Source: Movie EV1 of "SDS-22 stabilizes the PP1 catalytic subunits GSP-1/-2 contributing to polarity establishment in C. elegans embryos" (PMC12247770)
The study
The one-cell C. elegans embryo is polarized along its anterior-posterior axis by PAR proteins. The kinase PKC-3 and the PP1 phosphatases GSP-1/-2 act in opposition on PAR-2. The authors deplete or mutate SDS-22, a conserved PP1 interactor, and examine polarity and PP1.

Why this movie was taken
It compares SDS-22 depletion with control in two genetic backgrounds. Green is GFP::PAR-2. Four live embryos are shown: left column (A) gfp::par-2, right column (B) pkc-3(ne4246); gfp::par-2, a temperature-sensitive mutant with reduced PKC-3 activity at the semi-permissive temperature; top row ctrl(RNAi), bottom row sds-22(RNAi). RNAi was by feeding, with worms kept at 24°C; imaging was at 20-22°C. Midplane fluorescence images, one every 10 s, start in the early establishment phase and continue to the two-cell stage. Anterior is left, posterior right. No clock or scale bar is visible in the frames provided; the file contains repeated frames.

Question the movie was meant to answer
Where is PAR-2 over time in each background, and does depleting SDS-22 change its distribution?

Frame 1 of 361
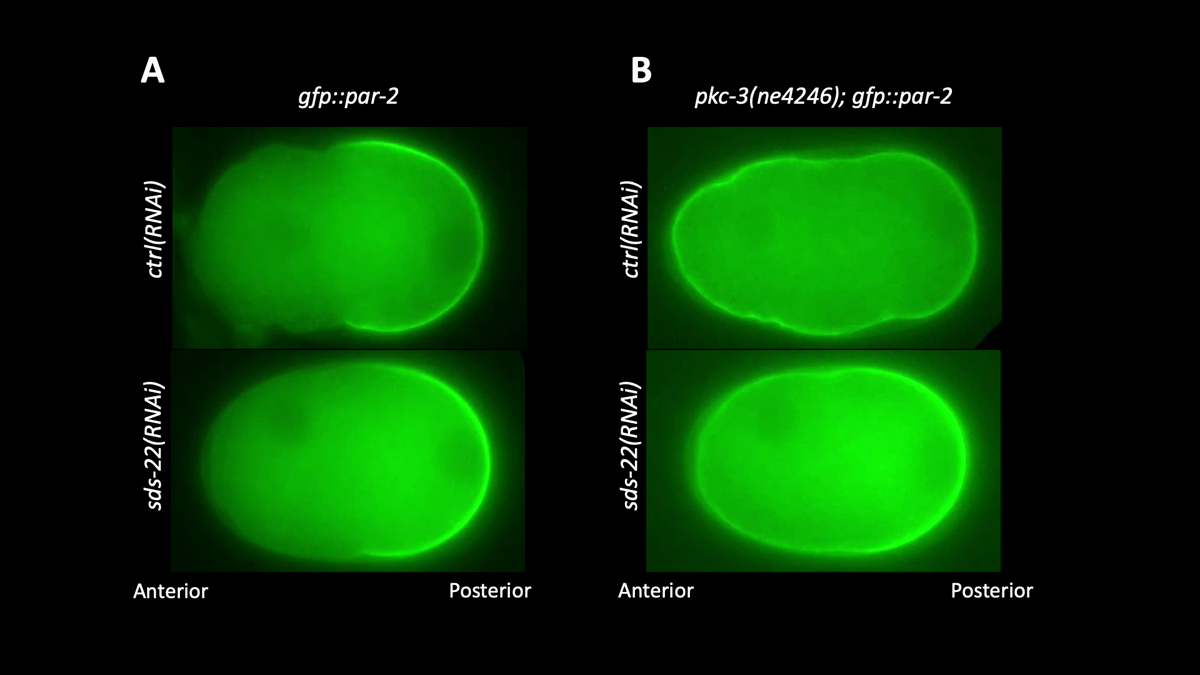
Each embryo is a single cell setting up its anterior-posterior axis. From other work, the sperm-derived centrosome triggers symmetry breaking, and actomyosin flow carries anterior PARs, including PKC-3, away from the posterior. PKC-3 phosphorylates PAR-2 and keeps it off the membrane, while the PP1 phosphatases GSP-1/-2 reverse this and let PAR-2 load. The experiment asks whether SDS-22 supports PP1 here: if so, its loss should reduce cortical PAR-2, most revealingly where weak PKC-3 lets PAR-2 spread.

All four zygotes are in establishment, with pronuclei, which exclude GFP::PAR-2, still apart where they can be made out. In the gfp::par-2 control, PAR-2 already occupies about 45% of the cell outline, ending near the furrowed, ruffled anterior cortex, a sign of actomyosin contractility. The sds-22(RNAi) embryo also has a posterior PAR-2 domain, so SDS-22 depletion has not prevented loading, but the domain is shorter, about 38% of the outline, with a softer edge. In the pkc-3 control, PAR-2 lines the whole cortex, including the anterior pole, as expected if too little PKC-3 activity remains to exclude it. In pkc-3; sds-22(RNAi), PAR-2 also reaches the anterior but is stronger posteriorly, where the display is saturated. That could be early rebalancing toward PKC-3, but slight differences in stage or focus between single embryos could also explain it.

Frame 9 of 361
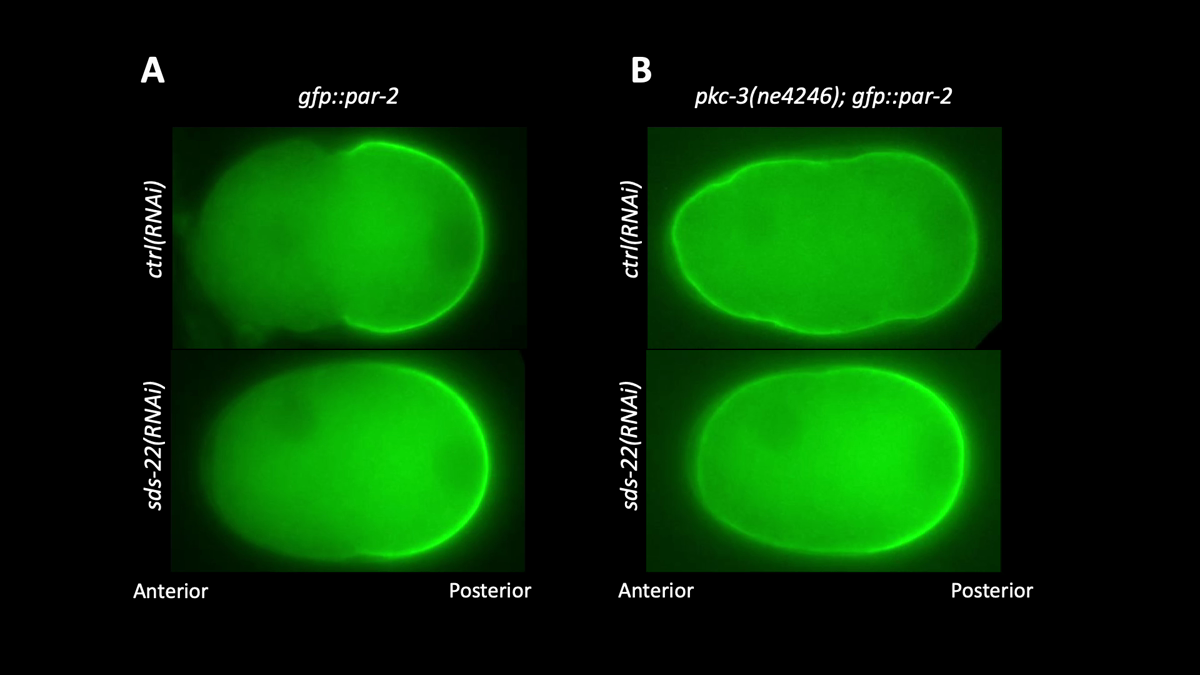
The gfp::par-2 control is still in establishment and its pseudocleavage furrow is sharpening. The cortex pinches in more clearly at the anterior edge of the PAR-2 domain, where contractile anterior cortex probably meets relaxed posterior cortex. The PAR-2 boundary itself barely moves, so flow and PKC-3 antagonism may already be close to balance there. In sds-22(RNAi), PAR-2 keeps its posterior domain without a comparably deep furrow, but one embryo cannot link that to SDS-22.

In the pkc-3 control, PAR-2 stays around the whole cortex while small ruffles on one flank smooth out, so the surface is still remodelling without clearing PAR-2 from the anterior. In pkc-3; sds-22(RNAi), the posterior bias persists and anterior PAR-2 remains. The whole embryo dims, cytoplasm included, so this is more likely bleaching or focus than PAR-2 leaving the membrane. Where visible, the pronuclei remain apart.

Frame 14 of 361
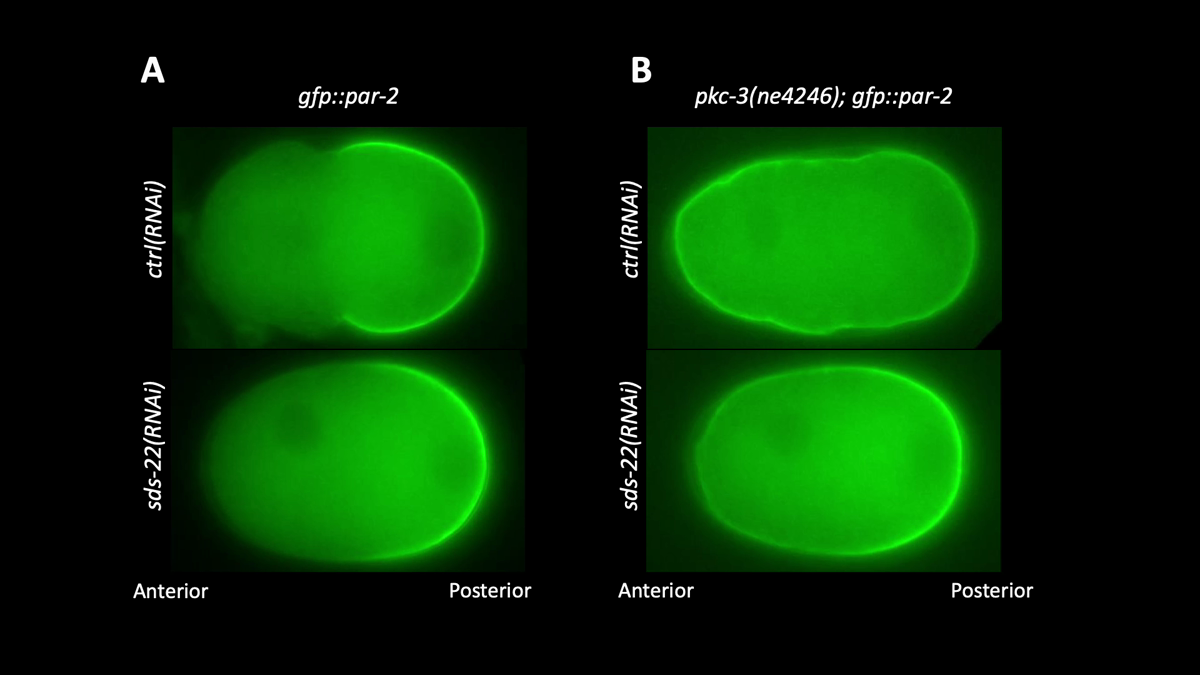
PAR-2 distribution is essentially steady in all four zygotes, while their cortices keep remodelling. In the gfp::par-2 control, the domain still stops at the pseudocleavage furrow without advancing, consistent with the suggested balance between PAR-2 loading and anterior exclusion. In sds-22(RNAi), PAR-2 holds its posterior domain as a slight indentation near its edge smooths out. The cytoplasm dims along with the cortex, so this gives no evidence of PAR-2 release.

In the pkc-3 control, shallow ruffles reappear under a continuous PAR-2 coat, so the earlier smoothing was transient. Contractility, probably actomyosin-driven, evidently persists without clearing PAR-2 from the anterior. In pkc-3; sds-22(RNAi), the anterior pole becomes slightly angular, while PAR-2 remains weaker there than posteriorly. That persistence makes momentary flicker a poor explanation, but stage, focus or embryo-to-embryo variation remain possible.

In both sds-22(RNAi) embryos, the pronuclei stand out more clearly but are still far apart, so meeting has not occurred.

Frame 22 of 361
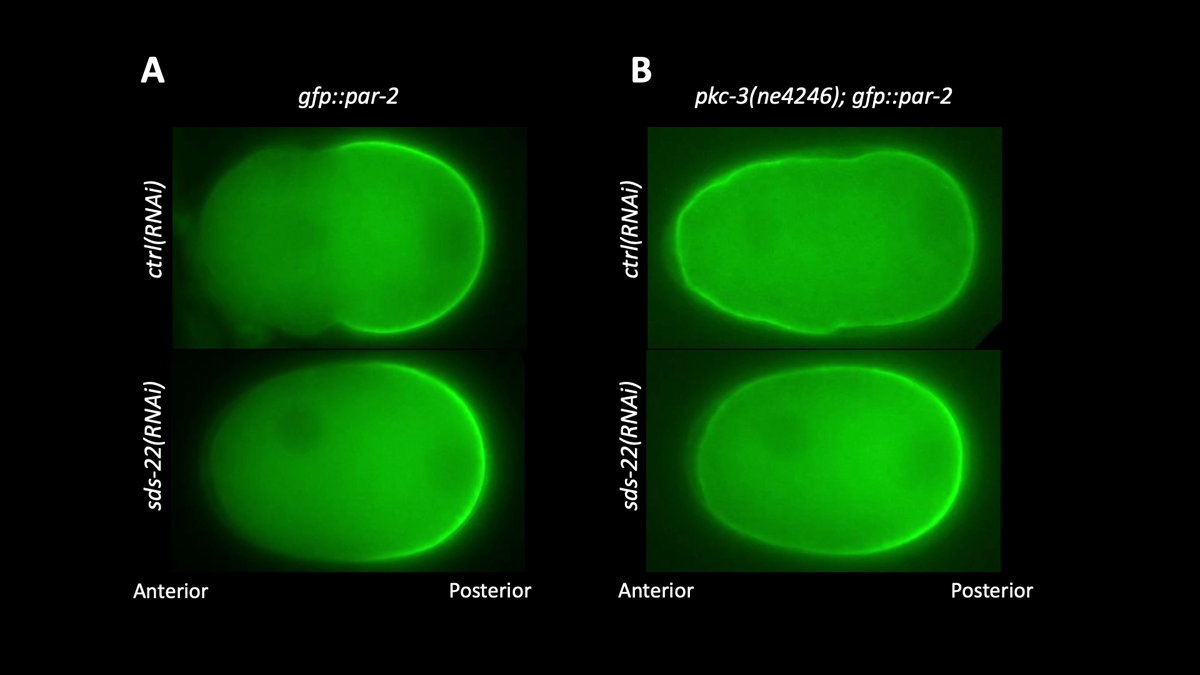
The zygotes are still in establishment, with cortical contractility continuing while PAR-2 domains hold their places. In the gfp::par-2 control, the anterior cortex bulges slightly more beside the pseudocleavage furrow, but PAR-2 neither crosses it nor retreats. The sds-22(RNAi) embryo likewise keeps a smooth-edged posterior domain.

The pkc-3 control changes shape most: its anterior flank becomes more angular and a notch on one side sharpens, roughly opposite a shallow dip, perhaps a weak pseudocleavage furrow. Unlike the wild-type furrow, this one marks no PAR-2 boundary. PAR-2 is at least as strong anteriorly as posteriorly, as expected if contractility persists but too little PKC-3 activity is left to exclude it; local membrane folding could also brighten the rim.

In pkc-3; sds-22(RNAi), the angular anterior pole rounds up again, yet PAR-2 remains weaker there, so the posterior bias does not depend on that distortion. It fits reduced PP1 support for PAR-2 loading, but is not proof. The visible pronuclei have barely moved.

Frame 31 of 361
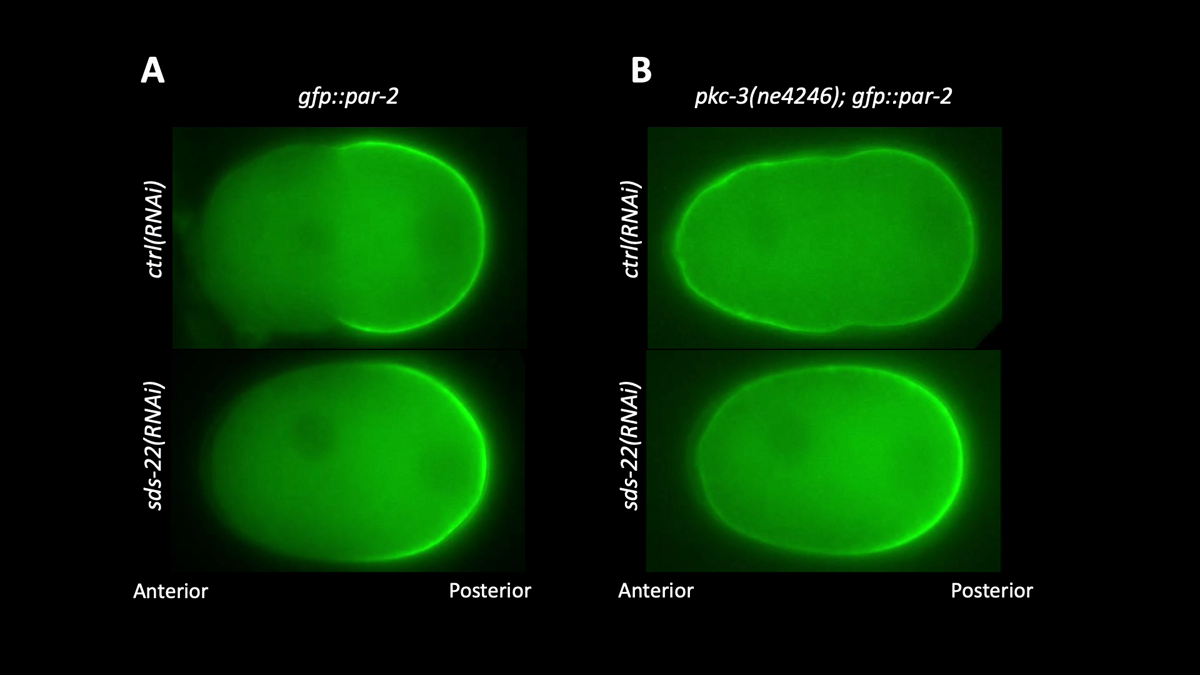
The zygotes remain in establishment, but their pronuclei are maturing. In the gfp::par-2 sds-22(RNAi) embryo, the anterior pronucleus has shifted slightly toward the posterior, and the posterior one stands out more clearly, just off the pole. This may be the start of migration, which from other work depends on microtubules. The pronuclei also show better in the controls, though growth and focus are hard to separate.

In the gfp::par-2 control, the bulging anterior cortex smooths while PAR-2 keeps its boundary, so the domain edge does not depend on each local contraction. In sds-22(RNAi), the posterior pole becomes more pointed as its flanks flatten, without PAR-2 being lost.

The pkc-3 control smooths its sharp notch but keeps shallow dips on opposite flanks, supporting a weak pseudocleavage furrow. PAR-2 still runs across it and stays strong anteriorly even where folds relax, so folding alone does not explain that signal. In pkc-3; sds-22(RNAi), the anterior cortex goes on dimming faster than the posterior cortex, so the bias sharpens a little. The anterior cytoplasm dims with it, so this is not evidence of release from the membrane alone.

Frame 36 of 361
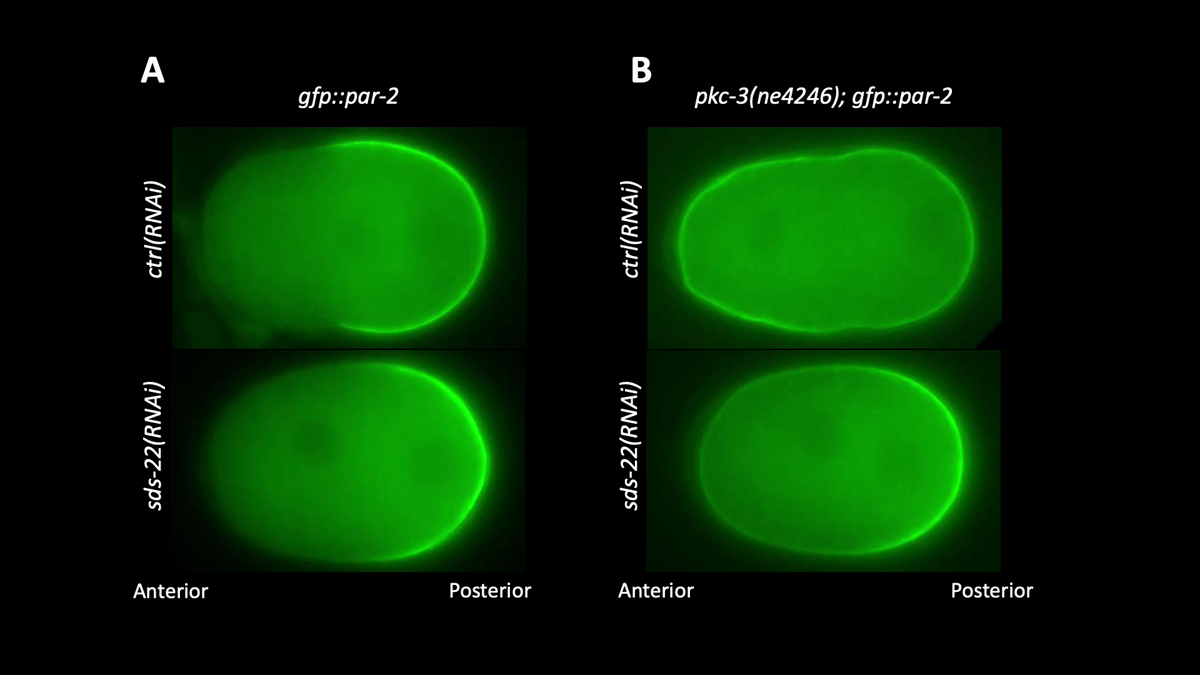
The pronuclei are now migrating in two zygotes. In the gfp::par-2 control, the anterior pronucleus runs toward the posterior by more than a tenth of the cell's length, crossing into the posterior half, while the posterior one barely moves. In pkc-3; sds-22(RNAi), the anterior one also moves clearly posteriorly and the posterior one now shows well inside the pole, so the gap between them narrows. From other work, microtubules from the sperm centrosomes and dynein drive this meeting.

In the gfp::par-2 control, the pseudocleavage furrow relaxes on one flank as this happens. PAR-2 does not flood forward as the furrow softens, so its confinement probably does not depend on a deep furrow. In sds-22(RNAi), the pronuclei barely move; the pointed posterior pole rounds and then points again, suggesting a shape fluctuation rather than lasting remodelling.

In pkc-3; sds-22(RNAi), PAR-2 keeps its posterior bias with a weak anterior rim. The anterior rim and anterior cytoplasm dim together while the posterior cortex dims much less, so PAR-2 is holding best at the posterior.

The pkc-3 control lags in pronuclear movement. Its anterior pole becomes blunt and angular while PAR-2 still coats it, so the embryos are not all stage-matched.

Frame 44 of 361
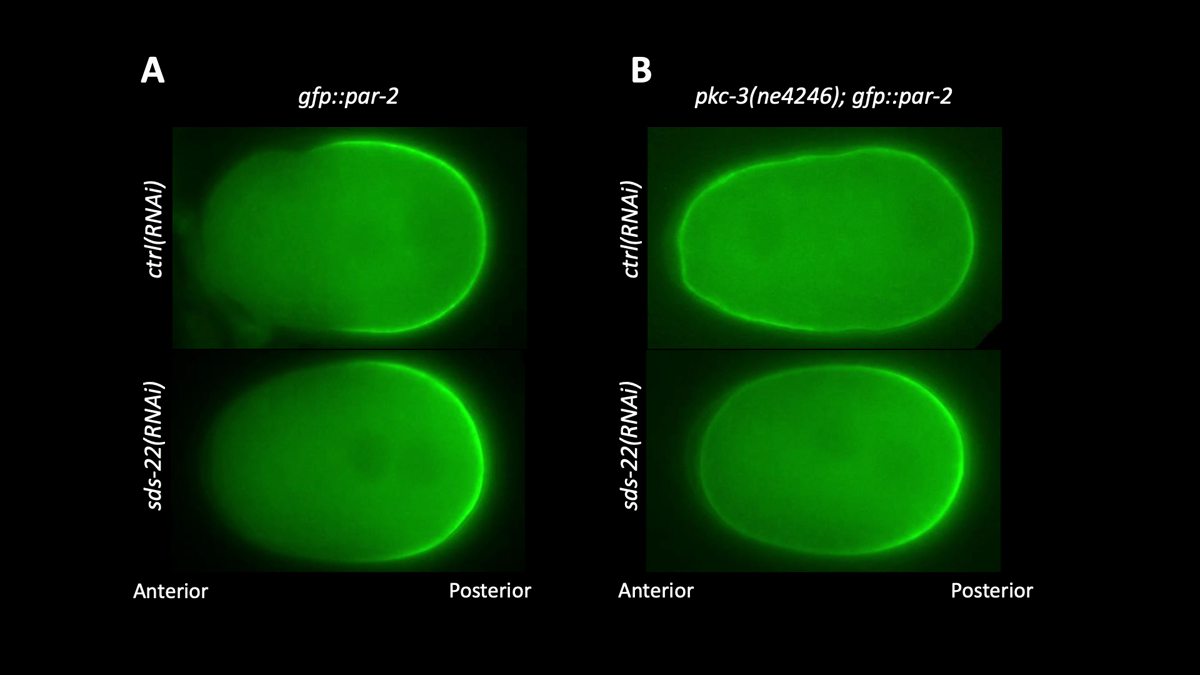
The pronuclei come together in the gfp::par-2; sds-22(RNAi) zygote. The anterior one rushes into the posterior half early in the interval, covering about a sixth of the cell's length in one roughly 10-second step, while the posterior one moves only slightly inward, and then the pair sits nearly side by side. A fast, one-sided run fits dynein pulling the anterior pronucleus along microtubules toward the sperm centrosomes, as known from other work. SDS-22 depletion has therefore not blocked meeting here. PAR-2 keeps its posterior domain throughout, and the pointed pole becomes blunter, supporting a transient shape change.

The gfp::par-2 control is close behind: its anterior pronucleus advances further into the posterior half, leaving little more than a nuclear diameter between the centres. The two embryos are therefore at nearly the same stage, yet PAR-2 covers about 46% of the control's outline and only about 37% of the sds-22(RNAi) embryo's. The control's pseudocleavage furrow tightens again on one flank, so its earlier relaxation was not final, and PAR-2 still ends near it.

In pkc-3; sds-22(RNAi), the pronuclei are fainter but still approaching, with a gap between them; PAR-2's posterior bias persists. The pkc-3 control's pronuclei remain far apart, and its flattened anterior pole buckles slightly inward under an intact PAR-2 coat, so cortical remodelling still does not clear PAR-2.

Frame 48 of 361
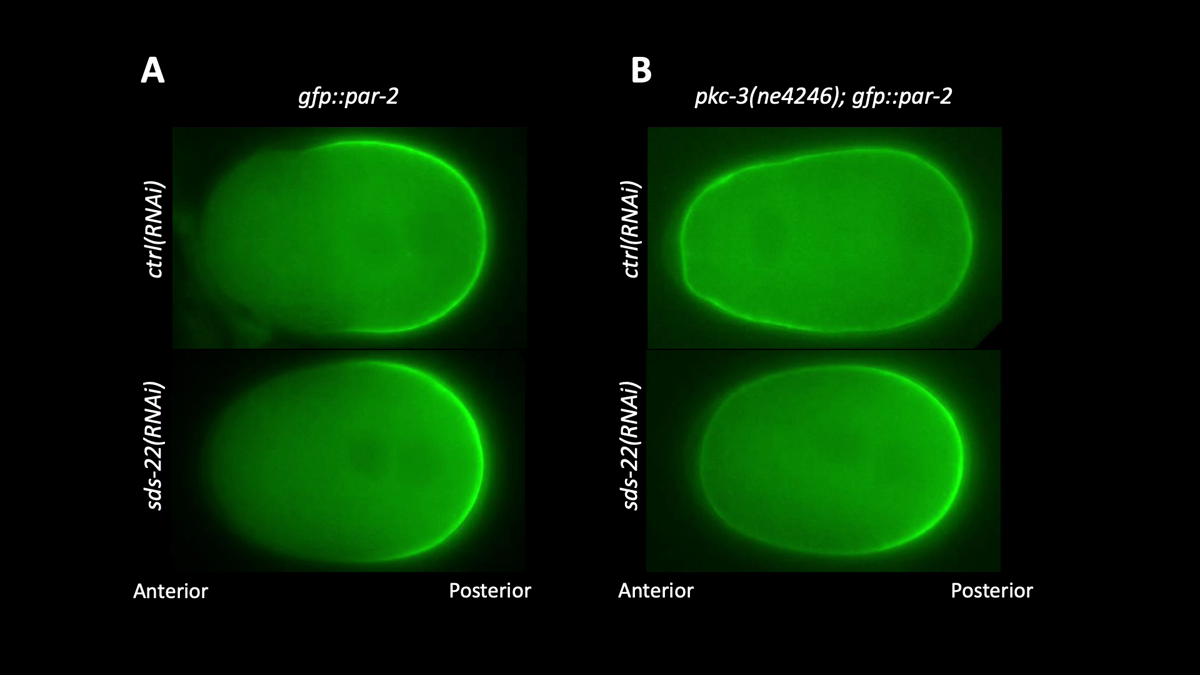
Over this single roughly 10-second step the PAR-2 domains hold in all four zygotes while pronuclei finish meeting in one and all but meet in another. In pkc-3; sds-22(RNAi), the anterior pronucleus makes another posterior step and comes to lie beside the posterior one, so SDS-22 depletion has not blocked meeting in this background either. In the gfp::par-2 control, the two PAR-2-poor pronuclei now lie close together in the posterior half. A small bright spot persists between them; it could be centrosome-associated PAR-2, but one punctum cannot establish that.

In gfp::par-2; sds-22(RNAi), the pronuclei stay nearly side by side in the posterior half, so the fast run is over. From other work, the joined pair next moves toward the cell centre and rotates, but neither step is visible yet.

In the pkc-3 control, the anterior pronucleus becomes more distinct while remaining far from the posterior one, supporting an earlier stage. One flank's dip smooths, but the buckled anterior pole persists under PAR-2. In pkc-3; sds-22(RNAi), the weaker anterior rim persists through meeting.

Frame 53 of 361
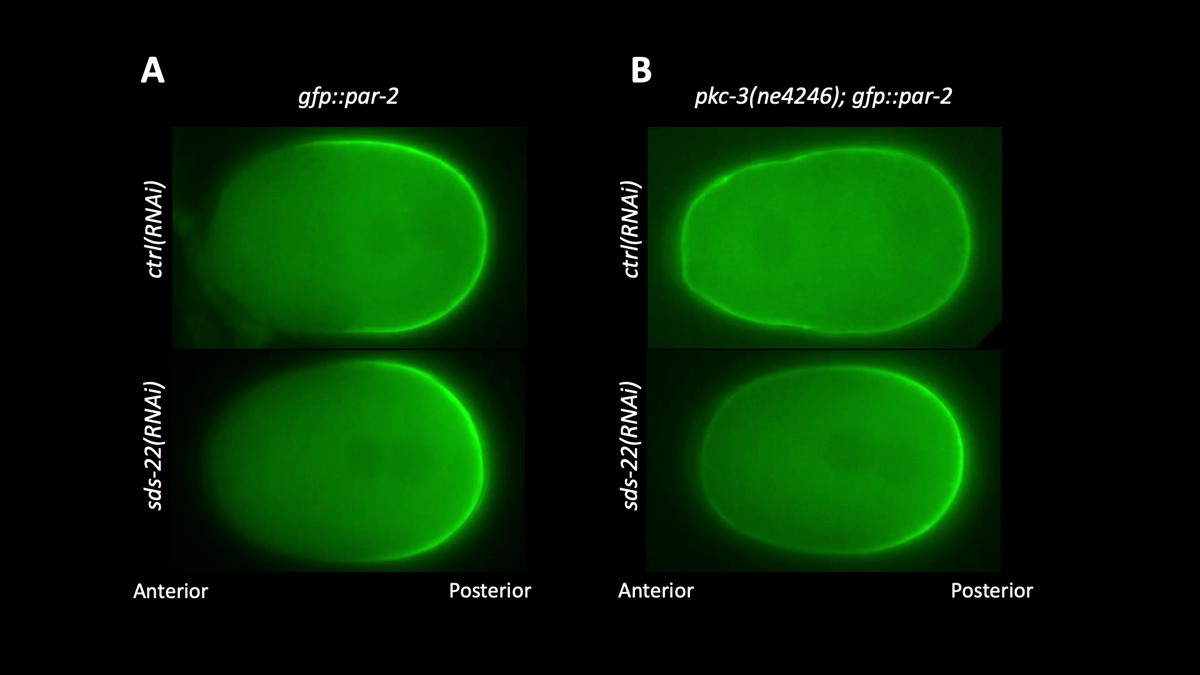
The pkc-3 control draws its cortex into a clearer pseudocleavage furrow as its pronuclei take a first small step toward each other, still far apart. The shallow dips on opposite flanks sharpen into paired indentations, strengthening the case for an organized, probably actomyosin-driven constriction. PAR-2 continues across both, so the furrow still marks no PAR-2 boundary, as expected if contractility can be patterned while PKC-3 is too weak to exclude PAR-2. The inward buckle at the anterior pole eases toward a flat face, its PAR-2 coat intact.

The gfp::par-2 control does the opposite: its flank notch relaxes into a smooth contour, yet PAR-2 does not spread over the anterior, again separating confinement from furrow depth. Its two pronuclei now sit side by side in the posterior half, so meeting is complete or nearly so.

In pkc-3; sds-22(RNAi), the two pronuclei come into view as an adjoining pair just posterior to the cell centre, confirming that they have met. PAR-2 keeps its posterior bias and weaker anterior rim. In gfp::par-2; sds-22(RNAi), the pronuclei and the PAR-2 domain hold their places, with no clear centration yet.

